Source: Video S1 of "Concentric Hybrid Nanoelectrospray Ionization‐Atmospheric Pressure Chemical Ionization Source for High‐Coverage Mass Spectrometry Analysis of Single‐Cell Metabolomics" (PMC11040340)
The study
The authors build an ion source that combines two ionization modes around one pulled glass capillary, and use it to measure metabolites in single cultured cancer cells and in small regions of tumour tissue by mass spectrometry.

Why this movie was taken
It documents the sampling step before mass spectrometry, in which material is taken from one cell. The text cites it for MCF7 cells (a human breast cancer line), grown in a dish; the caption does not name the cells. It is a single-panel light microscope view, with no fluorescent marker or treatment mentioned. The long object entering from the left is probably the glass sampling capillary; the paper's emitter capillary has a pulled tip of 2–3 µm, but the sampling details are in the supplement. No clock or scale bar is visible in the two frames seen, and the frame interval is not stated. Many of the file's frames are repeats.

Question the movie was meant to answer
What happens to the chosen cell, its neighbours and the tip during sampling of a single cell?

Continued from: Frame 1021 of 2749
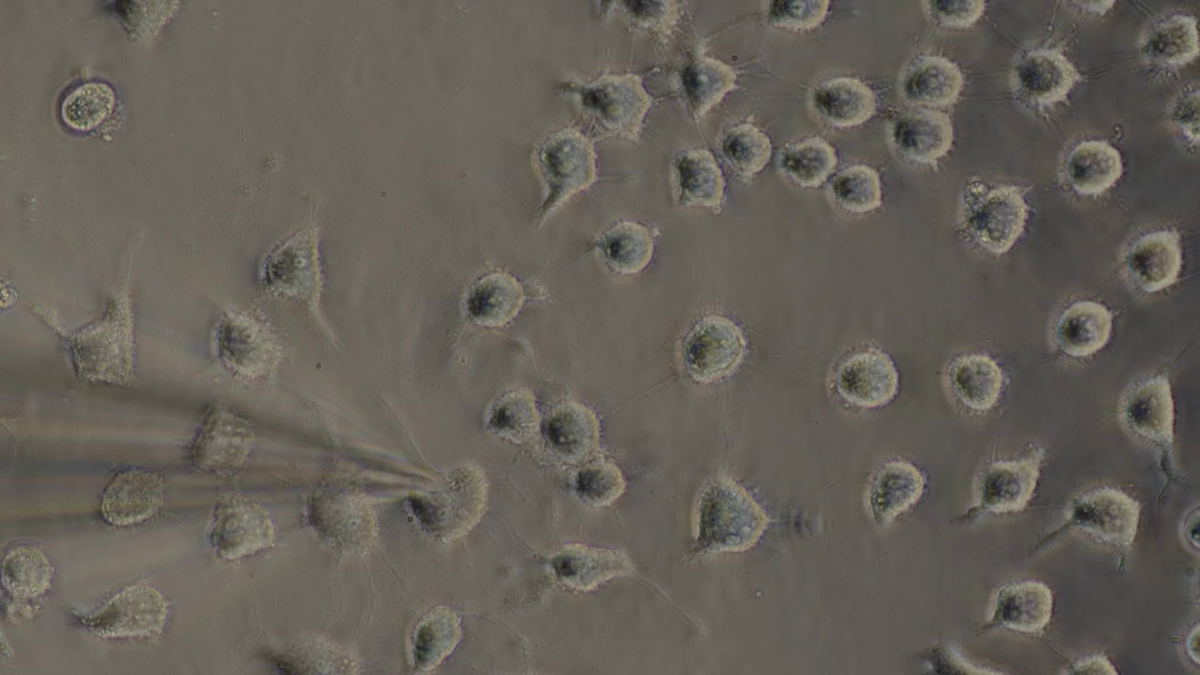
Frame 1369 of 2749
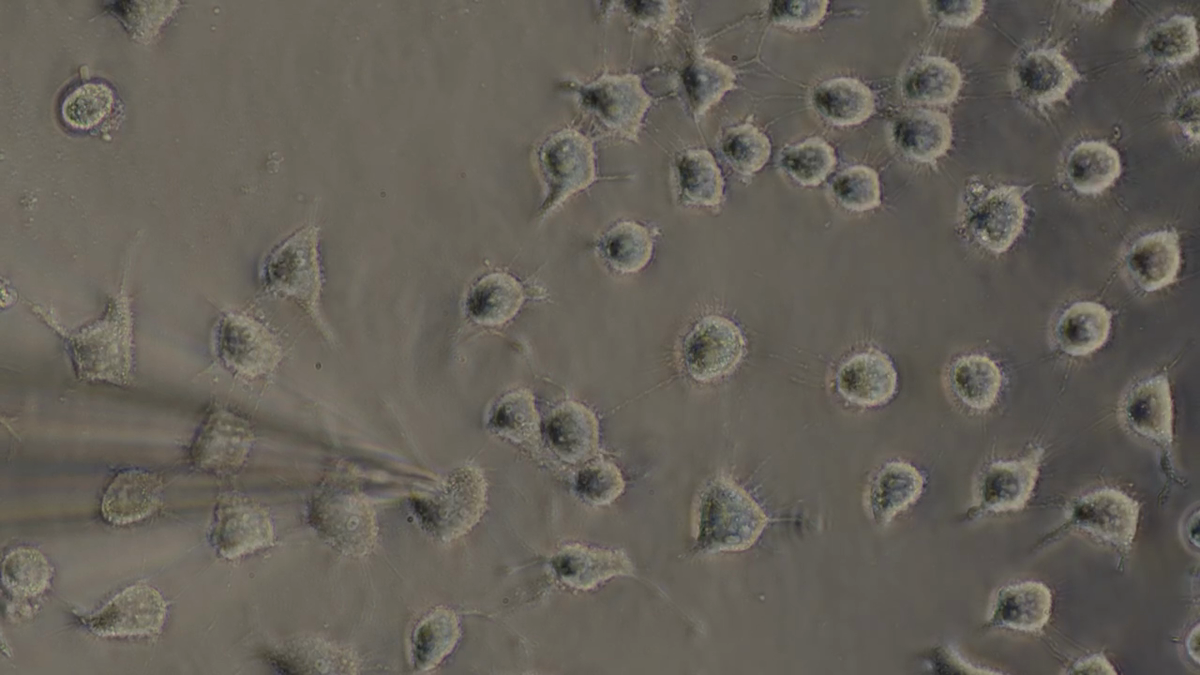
The target cell changes gradually here while its far margin holds: the granules near the tip become coarser and spread across its near half, and the near margin looks more notched beside the glass. Fine texture in the target rises by about a sixth, whereas nearby cells show no such rise. Cortex wrinkling over a cell that has lost some fluid, membrane damage under the tip, or organelles gathering there could all do this.

Near frame 1355 the boundary in the bore jumps from about 1.15 to 1.3 target-cell widths behind the tip, adding roughly half again to the filled volume of the cone. The glass near the tip softens at the same moment. The cell's far rim does not move, so much of that fluid was probably medium, or the cell gave up too little to show. The long process fades but the body does not recoil, so retraction is unlikely.

Among the distant neighbours, bright fibres come into view while dark ones fade. Specks on bare dish turn from dark to bright over the same frames, so the focal plane has shifted and most of these fibres were probably there already. Blebs and main attachments persist, giving no evidence of a response spreading from the target.

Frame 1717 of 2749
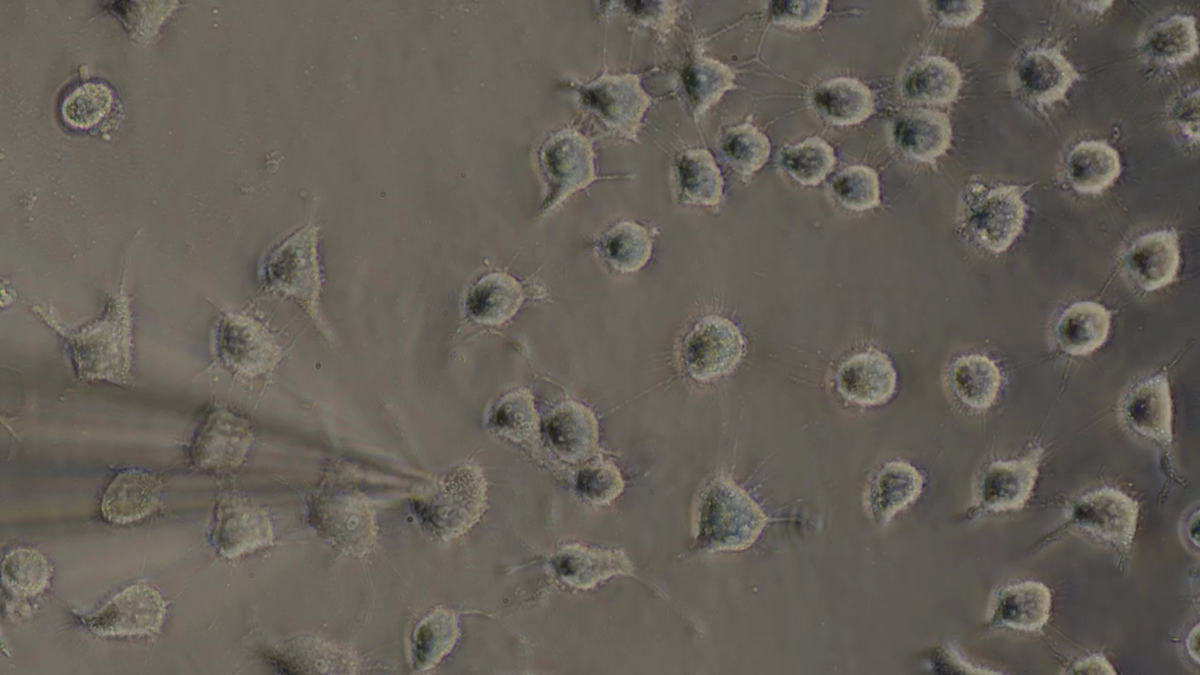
The target cell's interior keeps coarsening, while its outline stays much the same. Granules and short dark streaks now cover most of its near half and break up the dark near margin, a change that nearby cells do not share. The boundary in the capillary's bore creeps only slightly farther from the tip, so the coarsening does not need fast fluid entry at the same moment. It fits a slow response to earlier loss of fluid or to damage under the tip, such as cortex contraction over a slackened membrane, better than active draining now.

The glass edges over the near side of the cell blur briefly near frame 1650 and again at the end, and seem to stop slightly farther back. This may be a small lift of the tip. The cell neither rebounds nor collapses, so the change does not show whether the membrane was pierced. The long process at the target's near shoulder remains as a faint line.

The neighbours keep their outlines, and the distant blebbed cell keeps its blebs. Clearer fibres between stationary cells do not indicate new outgrowth, because specks on bare dish brighten along with them.

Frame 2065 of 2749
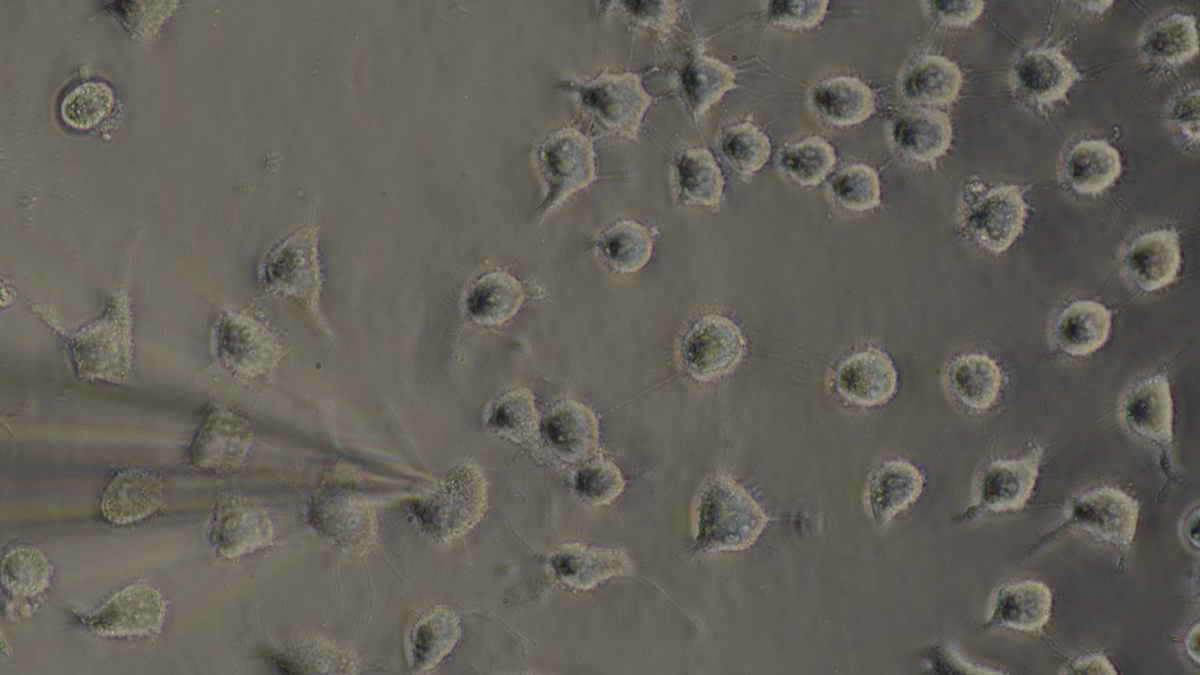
Fluid enters the capillary again. After a long slow creep, the boundary in the bore moves back in quick steps between about frames 1885 and 1990, from about 1.35 to 1.65 target-cell widths behind the tip, and ends near 1.7. In a cone this nearly doubles the filled volume.

The target does not shrink to match: its far margin stays in place, and its coarse texture persists without collapse or blebbing. A filled bore of this length and width holds a volume of the same order as the cell, so most of the fluid was probably medium entering beside the cell or through a poorly sealed contact. A smaller share of cytosol could be mixed in. The paired glass edges again reach onto the near side, so the possible tip lift did not persist as a withdrawal.

The neighbours stay put, and the distant blebbed cell keeps its blebs. Long dark fibres below and beside the target become visible again while some bright ones fade. Specks on bare dish lose their brightness over the same frames, so this is the focal plane partly returning and not growth or retraction.

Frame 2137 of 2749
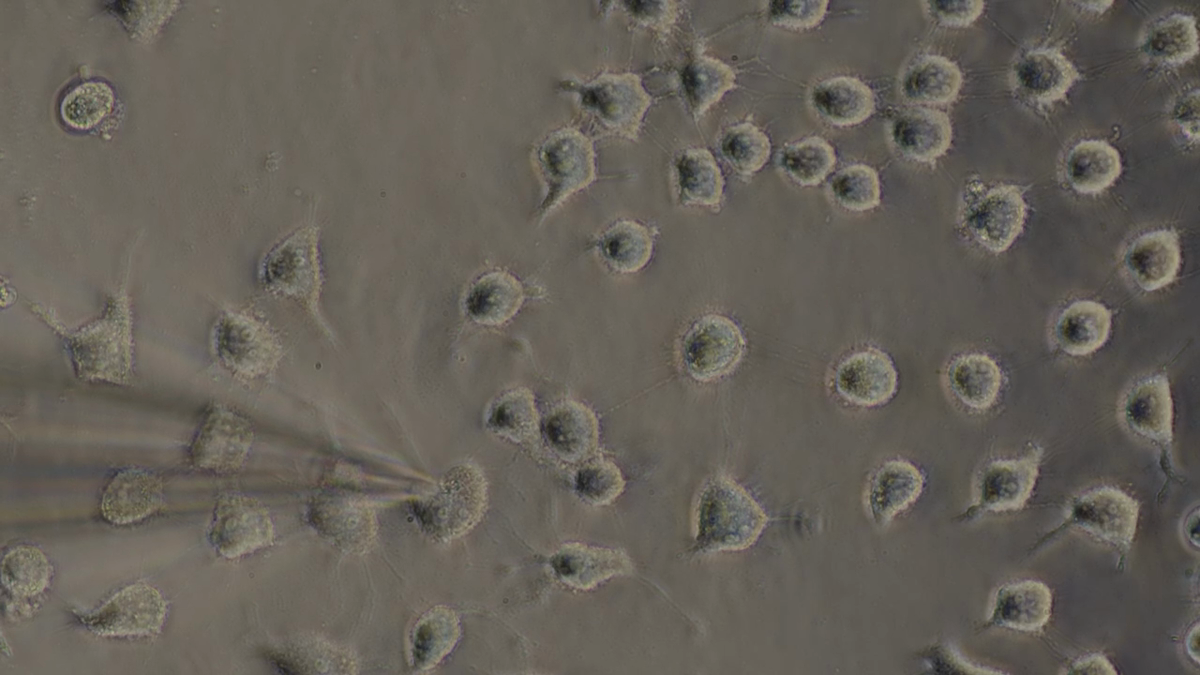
The target cell did not visibly change: it keeps its coarsely granular body and rounded far margin, and the capillary's paired edges stay over its near side without advancing or lifting. In the bore, the boundary moves slightly farther from the tip until about frame 2120 and then slips back, so a little fluid is probably drawn in and then partly returned. The cell neither shrinks with the first nor swells with the second. The volumes may be too small to show, or the fluid may be exchanged with the medium rather than with the cell.

The neighbours beneath the shaft also hold their outlines. Among the isolated cells far from the tip, only fine grain varies, while their bodies, tapered processes and attachments stay in place, so there is still no sign of a response spreading beyond the target. With repeated frames in the file, this stretch may be too brief to reveal slow changes in adhesion or shape.

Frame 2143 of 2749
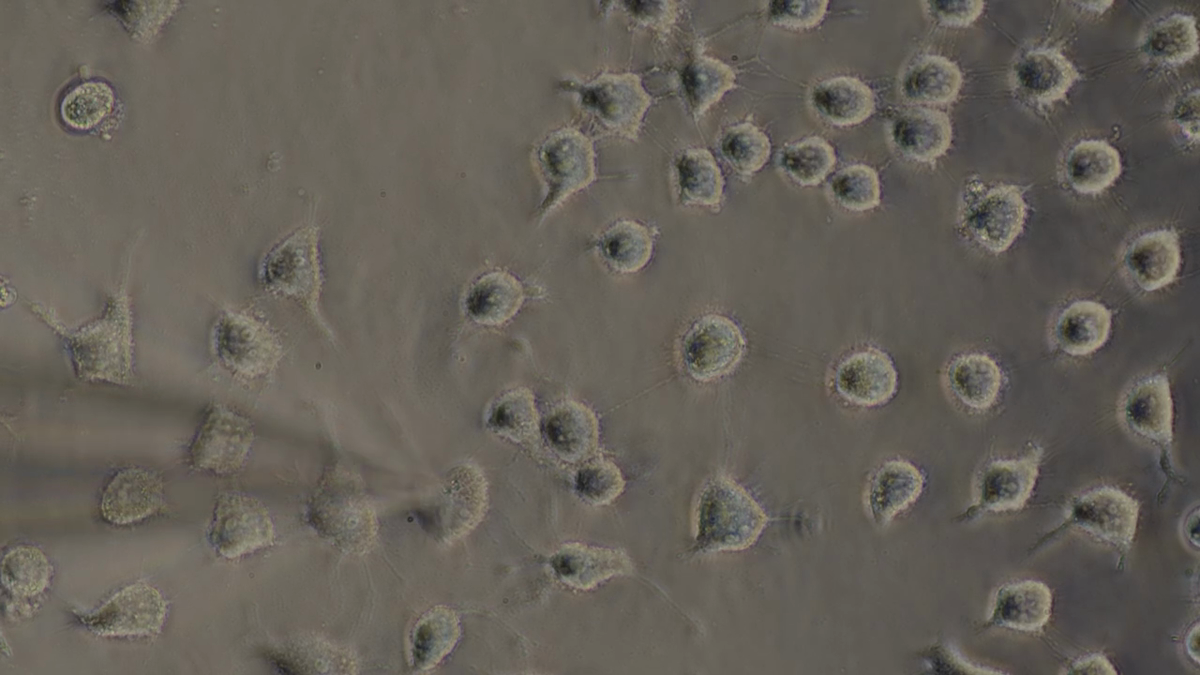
The capillary tip and the near side of the target cell are abruptly disturbed, most likely because the tip changes height or jolts. The glass edges blur within a couple of frames while neighbouring cells stay sharp, so this is not general loss of focus. A cut in the movie or coarse video coding could make it look faster or smoother than it was.

The target's far margin stays anchored and its granules there stay sharp, but its clearly granular body is now a narrower crescent, and the side facing the tip is smooth and dim beside a blurred dark patch. The tip may have pulled or pushed that side of the membrane and cortex, or drawn out cytoplasm. Blurring over an intact cell could look similar, so uptake from the cell is not proven.

Neighbours beneath the shaft keep their shapes and attachments, which supports the shaft having passed above them. The process rising from the neighbour behind the tip is seen more clearly now that the glass is blurred. It is separate from the faint one at the target's near shoulder.

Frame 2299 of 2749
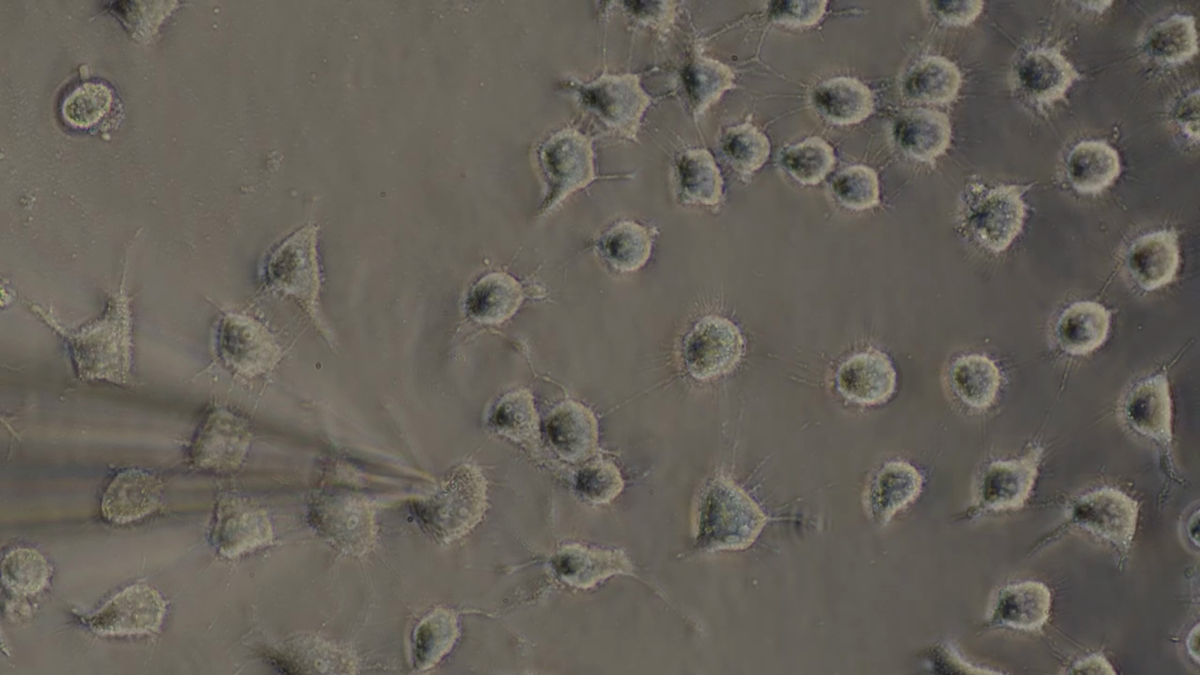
The target cell regains its fuller granular outline within about ten frames and then keeps it, and the capillary's edges sharpen on its near side again over the same moment. Lost organelle-rich cytoplasm would not be replaced so quickly, so the tip either briefly moved the membrane and cortex, or blurring hid an unchanged body.

Fluid then moves back and forth in the capillary. A curved edge like a meniscus slides toward the tip until about frame 2200, runs back to about two target-cell widths behind it near frame 2260, and returns to about 1.65. The return should push out roughly half of the filled volume, yet the target's far rim does not swell outward. A tip sealed into the cell would have inflated it, so most of this flow probably passes into the medium, and the seal, if there is one, is leaky.

A dark, streaked patch remains at the cell's near edge below the tip. It could be a dent or local damage, but many untouched cells also have a dark side. Neighbours keep their bodies and attachments. Their finer fibres brighten together with specks on bare dish, which fits a focus change better than outgrowth.

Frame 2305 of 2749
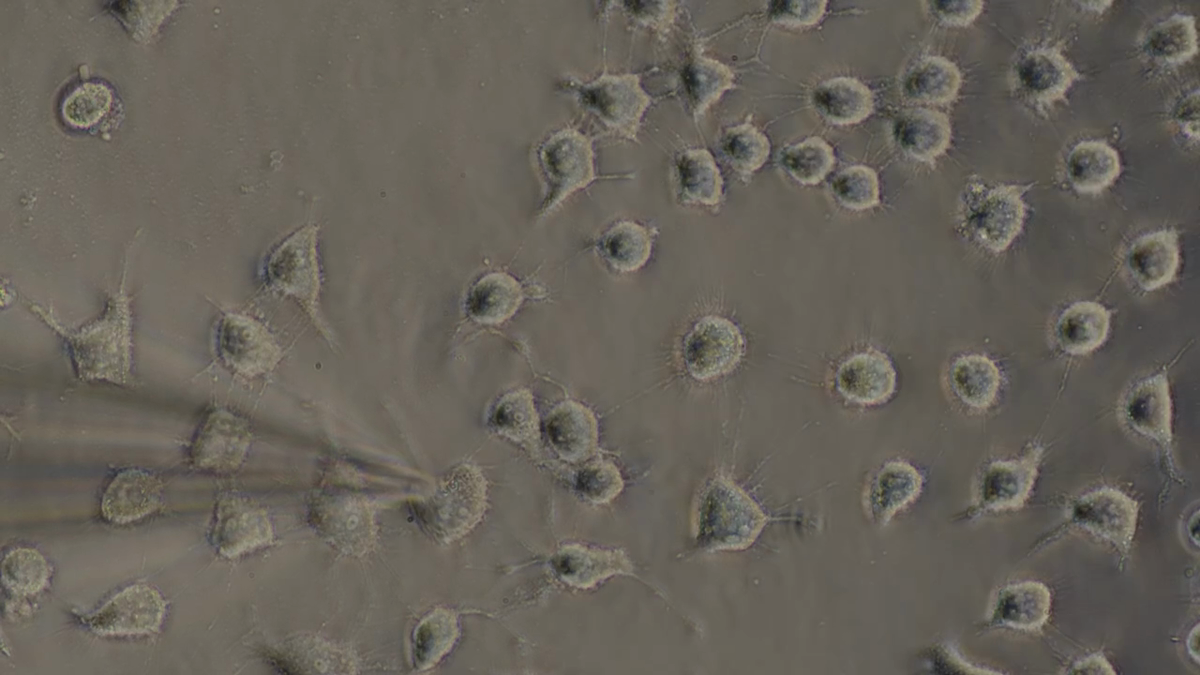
The target cell did not visibly change: it keeps its fuller granular body and neither shrinks, swells nor blebs. The boundary in the capillary's bore moves a little closer to the tip, so a small amount of fluid is probably leaving the capillary, and the end of the glass softens briefly while the cell stays sharp. The cell's failure to swell fits fluid passing into the medium, or a volume too small to see. The dark patch below the tip neither spreads nor fades, which argues against a growing wound.

The neighbours also hold still. Far from the tip, the blebbed cell keeps the same cluster of blebs, and the rounded cells keep their short surface fibres and the thin strands running between them. Only fine grain varies there, so there is still no sign of a response beyond the target.

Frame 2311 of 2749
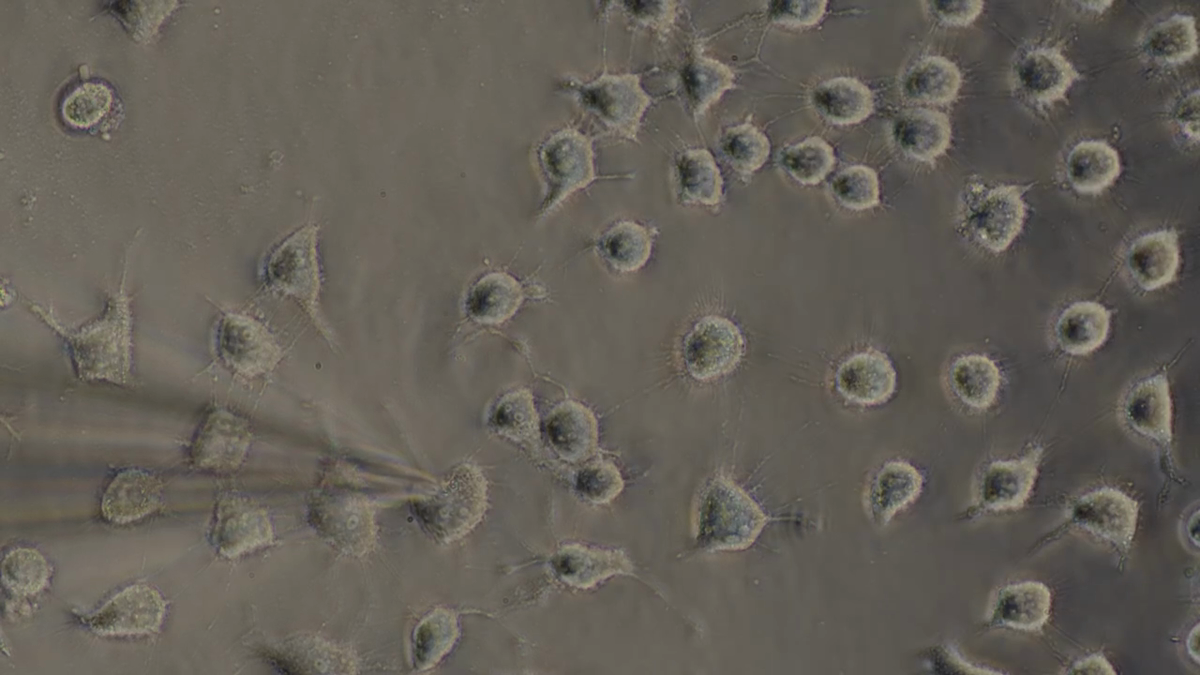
The target cell did not clearly change: its granular body and rounded far margin stay in place, and it neither shrinks, swells nor blebs with the capillary still at its near side. The glass edges are crisper where they meet the cell, because their brief softening has passed, so the slightly sharper notch there is probably not a new dent. The boundary in the bore comes to its nearest point to the tip in this part of the movie, so the small outflow is ending and no fluid is being drawn from the cell at this moment.

The distant neighbours also hold still. The blebbed cell keeps its cluster of blebs, and the thin strand linking two rounded cells neither breaks nor slackens, so those attachments show no sign of mechanical disturbance from the capillary. Their short surface fibres vary only in clarity, which over such a brief stretch is not evidence of remodelling.

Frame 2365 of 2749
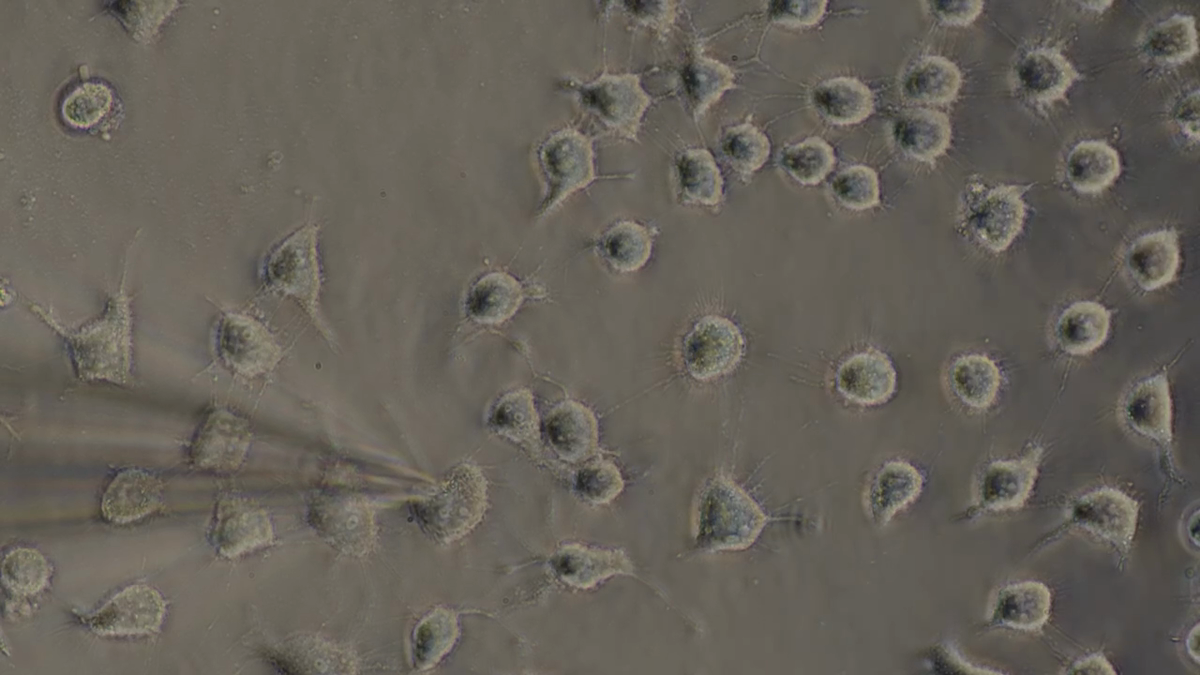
Fluid is drawn into the capillary again: the curved edge in the bore moves quickly away from the tip early in this interval, then swings back and forth, ending about 1.8 target-cell widths behind the tip. The swings suggest changing pressure, applied by hand or by a pump, or an unstable column.

The target cell does not follow them. Its granular body and rounded far margin stay in place, and the notch at its near side neither deepens nor relaxes, so it is either a steady passive dent or ordinary contrast. If the tip were sealed into the cell, swings of this size should make it visibly shrink and swell, so much of the exchange is probably with the medium.

The neighbours hold still as well. Far from the tip, the rounded cells keep their outlines, and the spindle-shaped and fan-shaped cells keep their tapered attachments. The thin strand running down from one rounded cell varies only in clarity, so it gives no evidence of a response spreading from the target.

